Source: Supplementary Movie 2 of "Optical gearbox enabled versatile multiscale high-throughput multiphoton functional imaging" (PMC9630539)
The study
The authors built an add-on for laser scanning two-photon microscopes that divides one wide scan line into several short ones, so that small fields can be imaged at high frame rates. They tried it in the brains of live mice.

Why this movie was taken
It belongs to the 2D calcium imaging tests. Neurons express a GCaMP calcium indicator (the last clip is labelled AAV-Syn-GCaMP8f, a fast version delivered by virus), which is brighter when calcium rises. Images are greyscale, one optical plane each. The paper's 2D recordings cover cell bodies, dendrites and dendritic spines, at 200 or 1000 frames per second. The file opens with a title card, "Optical GearBox 200 fps", and ends on a narrow strip with a printed clock (24.533 s) and a 10 µm scale bar. The strip is probably a 1000 fps recording, but this is inferred. The order of clips between, their playback speed and whether the clock restarts are not known.

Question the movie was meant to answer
What calcium signals, if any, can be seen in neuronal structures at these frame rates, and where and when do they appear?

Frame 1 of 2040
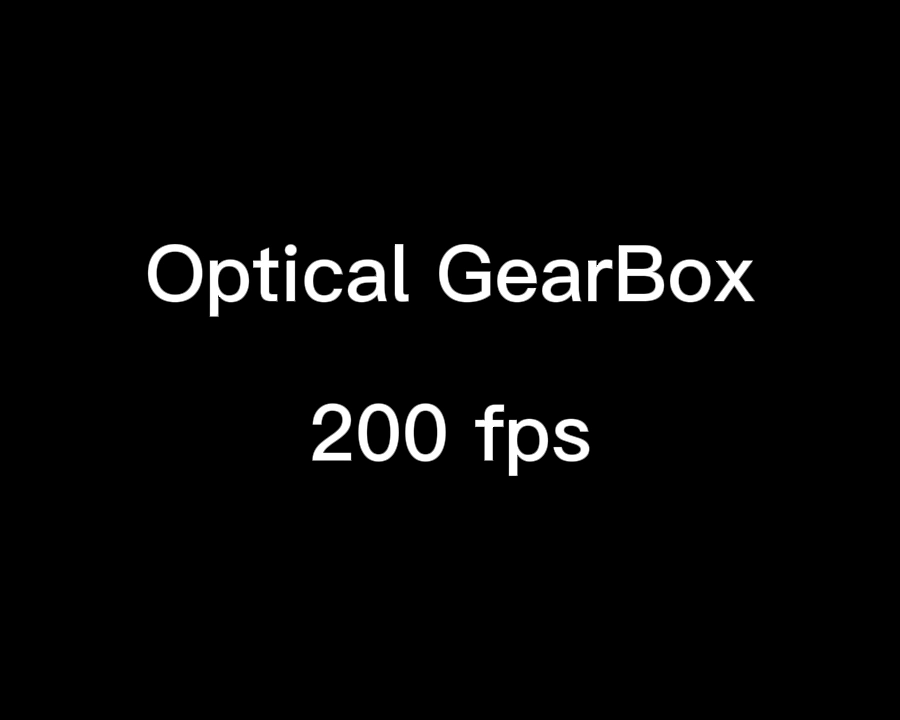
The system is a set of neurons in the brain of a live mouse, each carrying GCaMP, a calcium-binding protein that fluoresces more strongly when calcium rises. A resting neuron holds its cytosolic calcium near 50–100 nM, far below the level outside. In other work, an action potential opens voltage-gated calcium channels in the soma and dendrites within milliseconds, while glutamate arriving at a synapse admits calcium through NMDA receptors into a single spine, whose thin neck keeps much of that signal local. Buffers, pumps and exchangers then clear the calcium, so a transient typically rises fast and decays more slowly. GCaMP's own binding and unbinding slow this further, so the fluorescence is a delayed, smoothed report of spiking or synaptic input rather than of voltage itself.

At 200 frames per second, one image every 5 ms, the recording should resolve the rising phase of these transients and perhaps show whether a signal is confined to a spine, spreads along a dendrite or fills a cell body. The neurons' present state is unknown: this frame is only the title card announcing that rate, with no tissue in view, so it gives neither a resting baseline nor evidence of activity.

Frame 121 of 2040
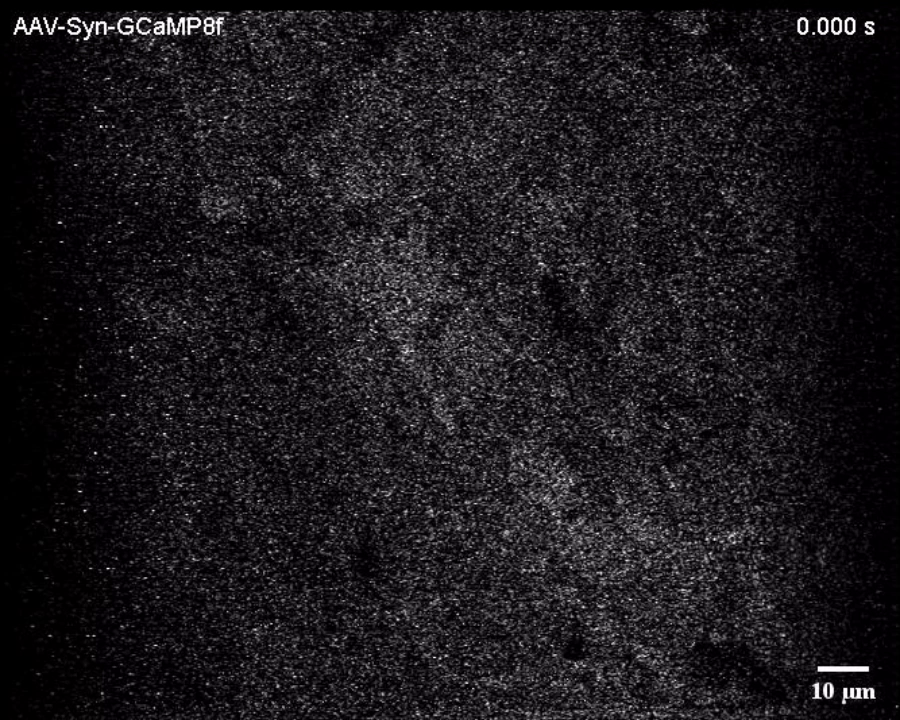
The neurons come into view mostly dim, as expected if most hold calcium low and GCaMP8f is largely calcium-free, though weak expression or few photons per 5 ms image would look similar. The label shows that this clip, too, uses the fast indicator, delivered by AAV under the synapsin promoter, which in other work restricts expression to neurons. The faint glow filling the tissue is therefore probably neuropil, the mesh of fine dendrites and axons, most too thin to separate here.

Within it, slightly brighter patches roughly 10–20 µm across form a loose diagonal band, and a smaller rounded spot lies apart. These could be cell bodies or stretches of dendrite, with more indicator or raised calcium. The dark gaps are probably capillaries or unlabelled cells, which lack GCaMP. With the clock at 0.000 s, this single image gives a starting level, not a transient; only a patch brightening and decaying over successive images would show activity.

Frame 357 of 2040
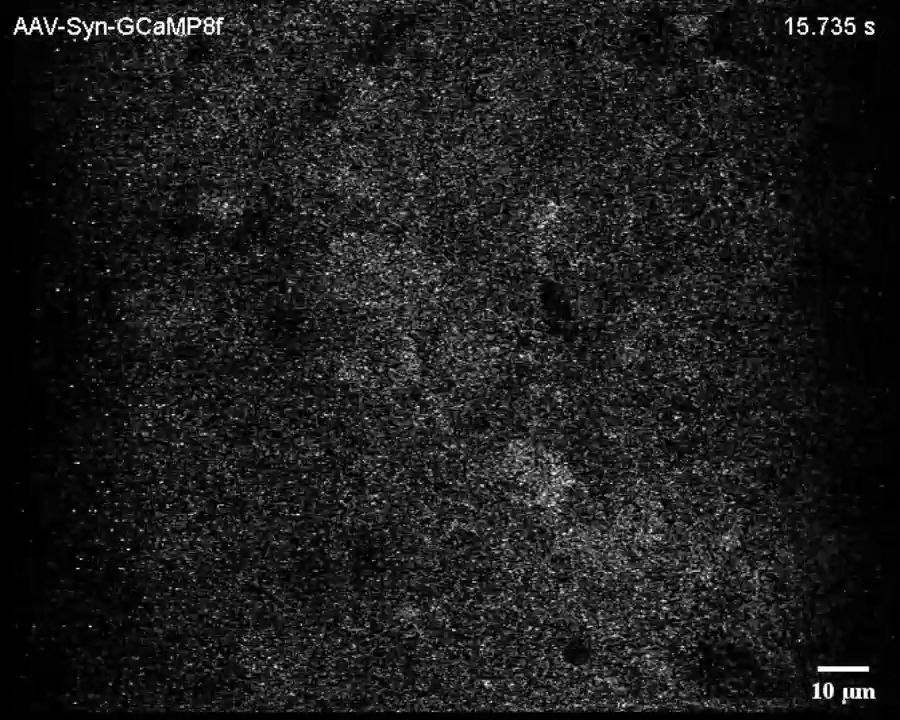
Separate neurons raise calcium at different moments, so activity here is sparse and not a shared wave. The upper patch brightens first, near 0.8 s, as a triangular body about 20 µm across. A compact body about 10 µm across then peaks near 2.1 s, halves in about 0.6 s and sinks back by 5.3 s. At 4.0 s a third cell near the field corner lights up as a ring around a darker nucleus. In other work, spikes open calcium channels in the soma, and pumps and exchangers then clear the calcium, which fits these rapid rises and slower falls.

A thin process, probably a dendrite, is brightest at 9.865 s along about 20 µm just below the triangular body, together with a fainter stretch beyond that body. The body itself is then at its resting level and brightens weakly only from 10.7 s. The dendrite therefore belongs to another neuron crossing the plane, or had its own local spike; both ends are bright together, which argues against entry at one spine.

The lower patch of the band becomes clearer after about 12 s, when the nearby dark gap and process also change slightly, so a small lasting focal shift may contribute. At 14.4 s it lights up sharply as a cell body with thin extensions at both ends and is half-faded within 0.3 s, which is a calcium transient.

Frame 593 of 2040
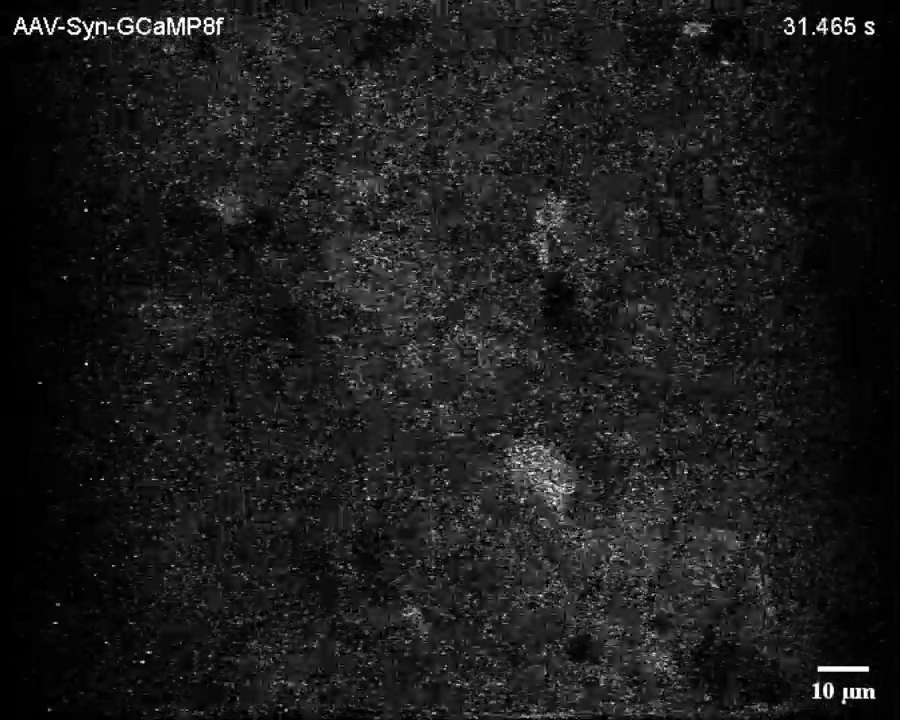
The lower cell body, about 15 µm long, fires in repeated bouts while most neighbours stay near their starting level. It peaks near 17.6, 24.0, 26.4 and 30.7 s, the 26.4 s rise being the largest, and between peaks falls most of the way back. Each peak lasts about a second or less, so the cell is not continuously bright; a burst of spikes reopening somatic calcium channels is the likeliest cause of each. It stays a little above its opening level between bouts, which could be scattered spikes, higher resting calcium or the small focal shift.

At 24.0 and 26.4 s narrow extensions light up at both ends of the body with it. They are probably the bases of dendrites, invaded by the same spikes.

A separate cell body cut by the edge of the field brightens at 19.5 and 20.8 s and again near 27.7 s, at moments when the lower body has no peak, so the two are not driven together. The process beside the dark gap, possibly a capillary, stays at the level it had reached and shows no peaks matching the lower body. A focal shift is therefore a poor explanation for the brief rises.

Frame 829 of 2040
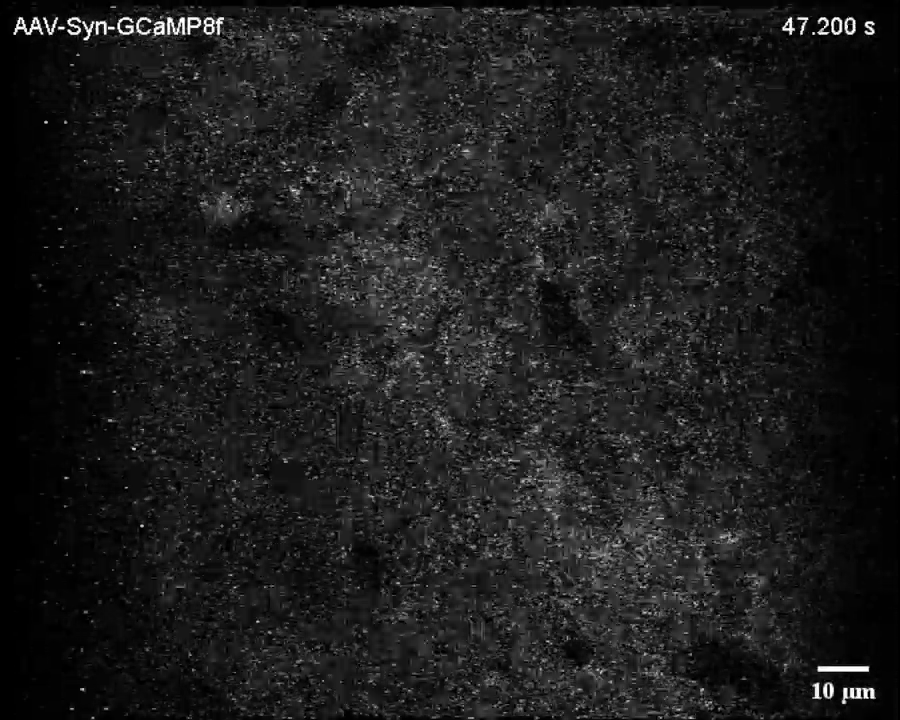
Activity moves from the lower body to other cells. The lower body has no strong bout after 31.5 s and settles just above the neuropil, probably because its firing slows. At 32.5 s the compact body seen firing near 2 s fires again, now with a straight thin process about 20 µm long lit beside it, probably its dendrite or axon.

The upper patch proves to be the triangular cell, about 20 µm across, probably a pyramidal neuron whose corners are the bases of dendrites. It fires at 37.9 s and 40.8 s, with a weaker rise near 44.8 s. At 37.6 s its rim is brighter than its centre, the cytoplasm filling before the nucleus; by 37.9 s the whole body and fine processes at its base are bright. Each strong signal halves in well under a second, as expected if pumps and exchangers clear calcium after a short burst.

The dendrite below this cell stays dim at 37.9 s but lights up strongly with the body at 40.8 s, along with a process at the opposite side, and fades over about a second. It had also lit up near 10 s while the body was dark. This changing partnership suggests another neuron's dendrite crossing the plane, sometimes active together with the triangular cell, although a dendrite of that cell with its own local spikes is not excluded.

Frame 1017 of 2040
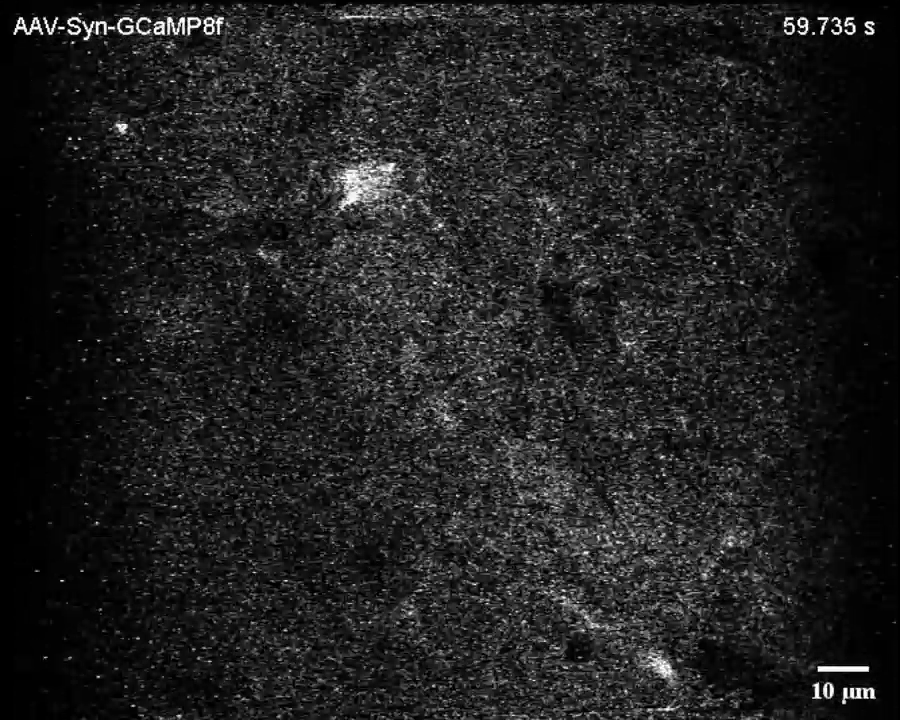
Two neurons already seen firing do so again, in turn. The triangular cell gives a weak rise near 49.9 s, then a strong one at 51.5–51.7 s that spreads into fine processes at its base, halves in about half a second and is gone by 53.3 s. The shape is the same as at its earlier bouts, so one cell accounts for them, and so short a signal fits a spike burst followed by calcium extrusion. The dendrite just below stays dim throughout, as it did at 37.9 s, so firing of this cell does not always bring calcium into that dendrite, if it is this cell's at all.

Near 56 s a few thin processes beside the large dark gap at the field's lower edge brighten faintly. From 59.5 s the compact body about 25 µm from the triangular cell rises steeply, its third strong transient after those at 2.1 and 32.5 s, and is brightest at 59.735 s. In the same quarter of a second a spot by a small dark gap lights up with a thin process running from it, probably a dendrite with a swelling or part of a cell body. The two are some 115 µm apart and the triangular cell stays dark, so this is joint activity of a few structures and not a tissue-wide rise; shared input or coincidence could explain it.

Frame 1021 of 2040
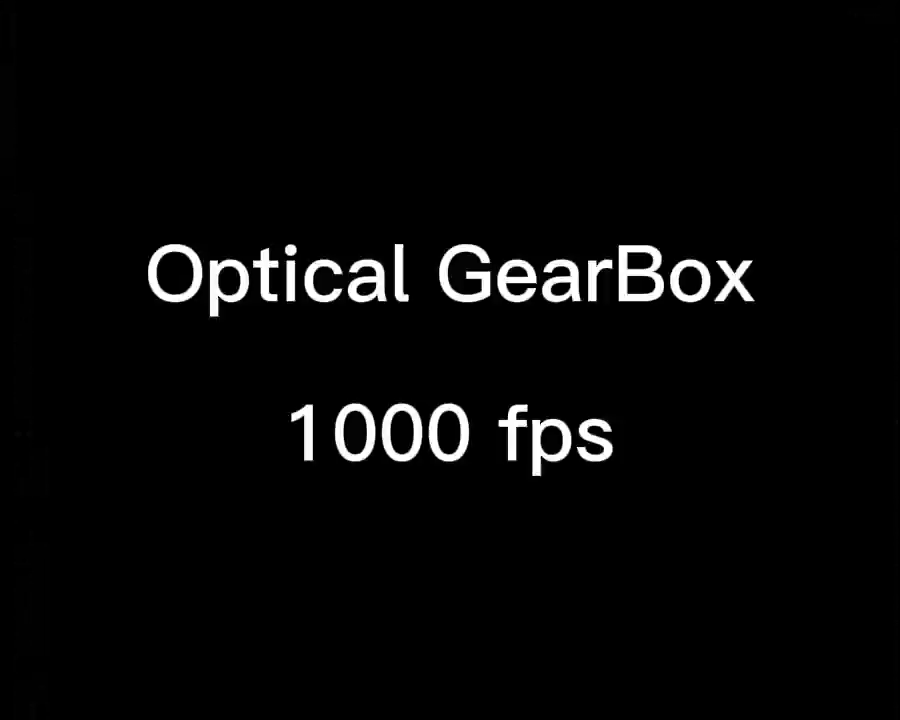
The neurons are out of view, so this interval adds no evidence about their calcium. The 200 fps clip stops with the compact cell still bright at 59.735 s, so the clearance of this last transient went unseen, although the same cell returned to rest within a few seconds after its two earlier ones.

The card announces 1000 fps, one image per millisecond, close to the duration of an action potential. In other work, calcium channels admit most calcium as the spike repolarises. The jGCaMP8 sensors can reach half of their rise in about 2 ms (PMC10060165), and jGCaMP8f decays in about 40 ms after one spike but 120 ms after ten in axon terminals (PMC12045362). Faster imaging could therefore trace the onset in a dendrite or spine more finely, but the indicator would still blur closely spaced spikes, and each image collects fewer photons.

The clock advanced about 67 ms per movie frame, so the first clip as shown could not resolve most rising phases.

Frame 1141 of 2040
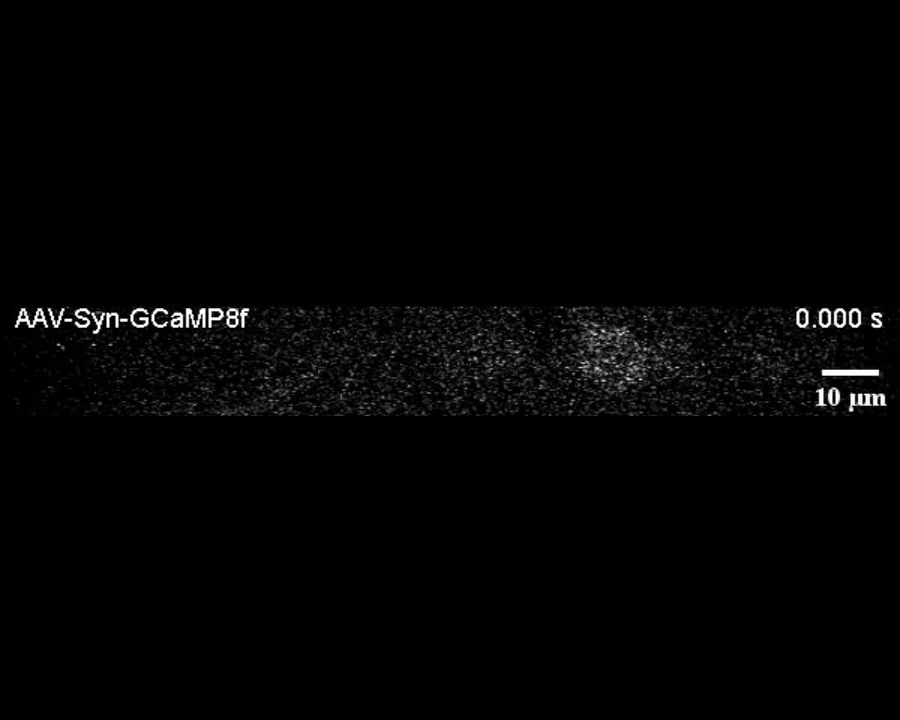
One neuron in this new recording probably starts out with more calcium-bound GCaMP8f than its surroundings. A rounded patch about 10–12 µm across, the size of a small cell body, stands above the dim neuropil at 0.000 s. It may be firing already, or it may hold more indicator or a higher resting calcium; one image cannot separate these, and only later brightening or dimming would. A fainter patch lies roughly 20 µm away across a darker gap and may be a second, quieter or slightly out-of-focus cell, though it barely exceeds the background.

The strip is only about 19 µm tall, so a cell body fits but most of its dendritic tree would lie outside. Each 1 ms image collects so few photons that the speckle is not calcium activity, and no dendrite or spine can be made out. The clock has restarted, and nothing shows whether these are the neurons seen at 200 fps.

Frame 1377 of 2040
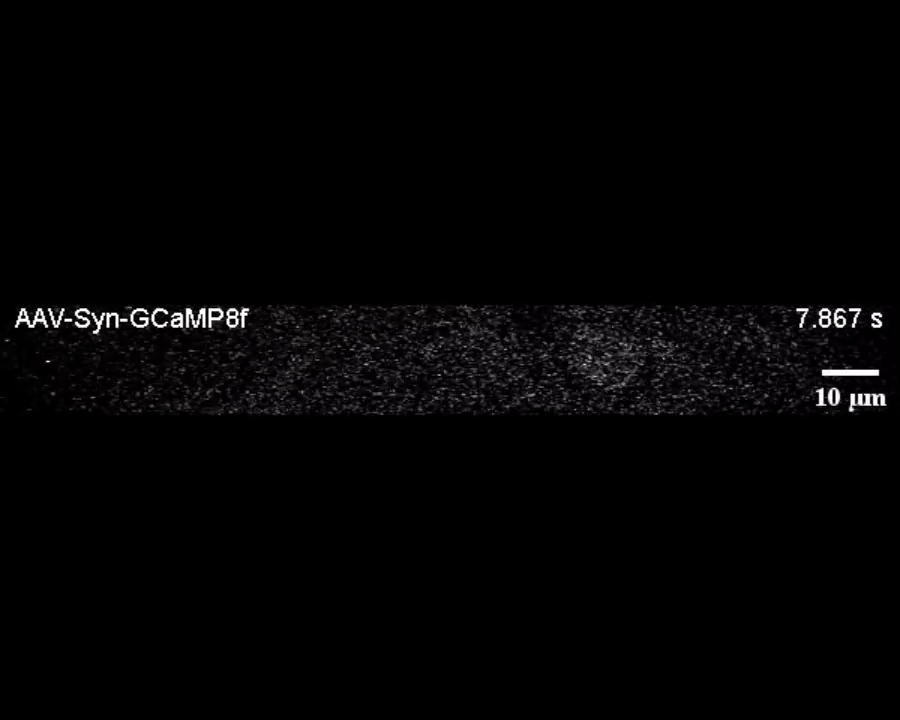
The small neuron probably fires in at least two separate bouts, with calcium clearance between them. Its starting glow fades within about 0.8 s, so it was the tail of earlier activity and not just extra indicator. The cell then rises abruptly at 1.2 s, peaks near 1.9 s and decays to the neuropil level by about 4 s. A second bout starts near 5.4 s, peaks near 6.0 s and is nearly gone by 7.9 s. Its neighbour and the neuropil do not follow, so calcium probably enters this cell through channels opened by its own spikes.

At 1.2–1.5 s the signal forms a ring about 13 µm across with a darker centre, which supports a cell body: GCaMP is largely kept out of the nucleus (PMC10060165). The centre brightens later, near 2.1 s, and stays bright after the rim has dimmed; the second bout also ends with the centre brighter than the rim. The cell does not move sideways, and repeating the same order favours calcium reaching the nucleus slowly and leaving it slowly, over a chance focal shift.

The clock advances about 33 ms per movie frame, so millisecond onsets are not resolved as shown, and each bout may contain several unseen spikes.

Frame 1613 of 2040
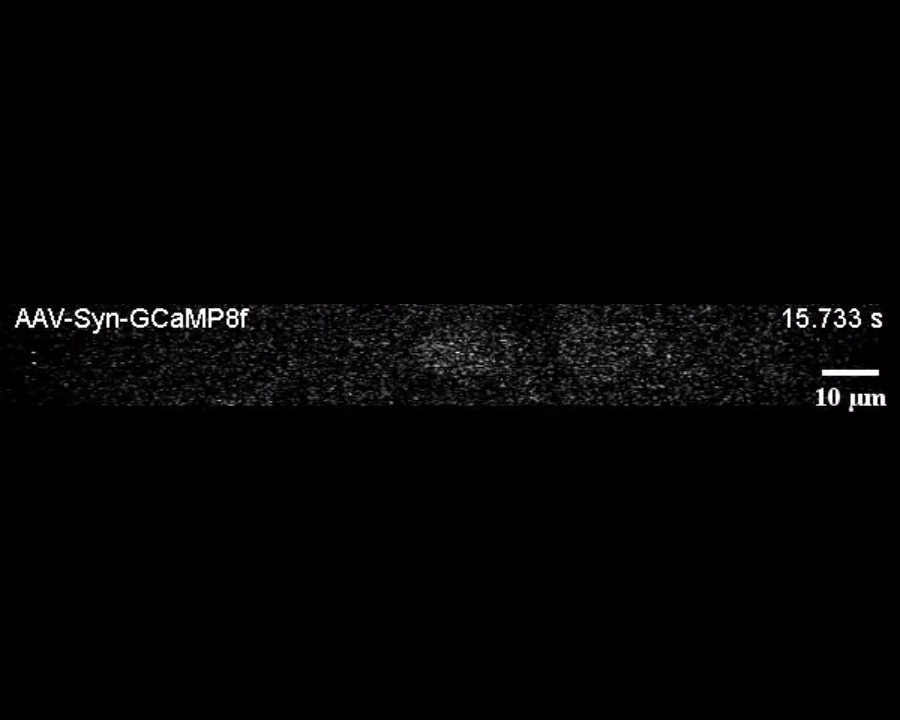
A second neuron becomes active while the first stays quiet, so these two neighbours probably fire independently. The faint patch across the dark gap gives a small rise at 11.6 s, a brief stronger one at 12.4 s, and its largest from 13.6 to 13.9 s. It is then a bright body about 14 µm long, with a dark centre at first that fills afterwards, which supports a cell body with a nucleus. A tapering process, probably a dendrite, lights up with it for about 15 µm, from the body to the edge of the strip. In other work, spikes starting near the soma back-propagate into dendrites and open calcium channels along them, which would explain the joint signal, although the spread itself is not resolved.

The process falls below half within about 0.3 s of its peak and is lost by about 14.7 s, when the body has only just halved. This fits faster clearance in a thin dendrite with a larger surface for its volume. The body has a shoulder near 15.4 s, perhaps a few more spikes, and is still somewhat raised at 15.7 s. The first cell remains a weak patch with no new peak after 7.9 s. Tissue movement is a poor explanation, because the first cell does not change to match.

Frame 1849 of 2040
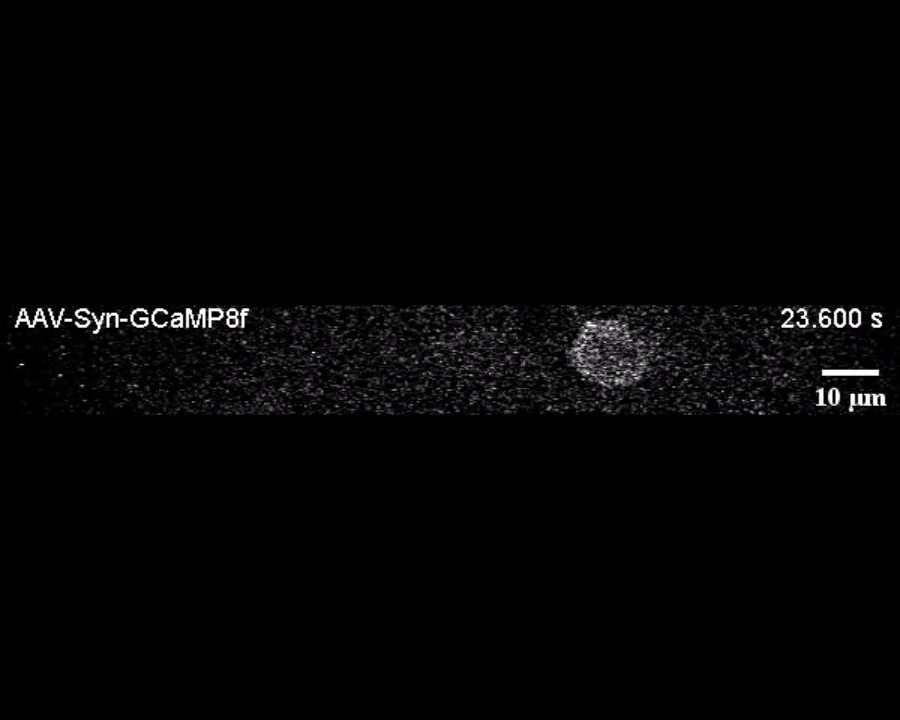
The first neuron enters its strongest calcium rise yet, while the second falls almost to neuropil level, so the two still look independently active. From a weak patch at 16.8 s, the first cell becomes a sharp ring about 14 µm across at 16.9–17.1 s and is brightest near 17.8 s as a filled disc. It then fades over about five seconds to a faint blur by 22–23 s. This outlasts jGCaMP8f's own decay, which is near 0.1 s even after ten spikes in axon terminals (PMC12045362), so spiking probably tapered off, or calcium itself cleared slowly. The ring returns, more weakly, at 23.5–23.6 s, probably a new bout.

The centre follows the rim both ways: it reaches half its height about 0.3 s later and takes about 0.8 s longer to fall to half, ending brighter than the rim. This is the order seen in the earlier bouts, without sideways movement of the cell. It fits calcium passing through nuclear pores and lighting some GCaMP8f in the nucleus; in other work calcium crosses the envelope freely (PMC1950097) and nuclear signals are slower (PMC10060165). Calcium-loaded cytoplasm above or below the nucleus should brighten with the rim, so it explains the delay less well. A small change in focus is still not excluded, because no separate marker reports the plane.

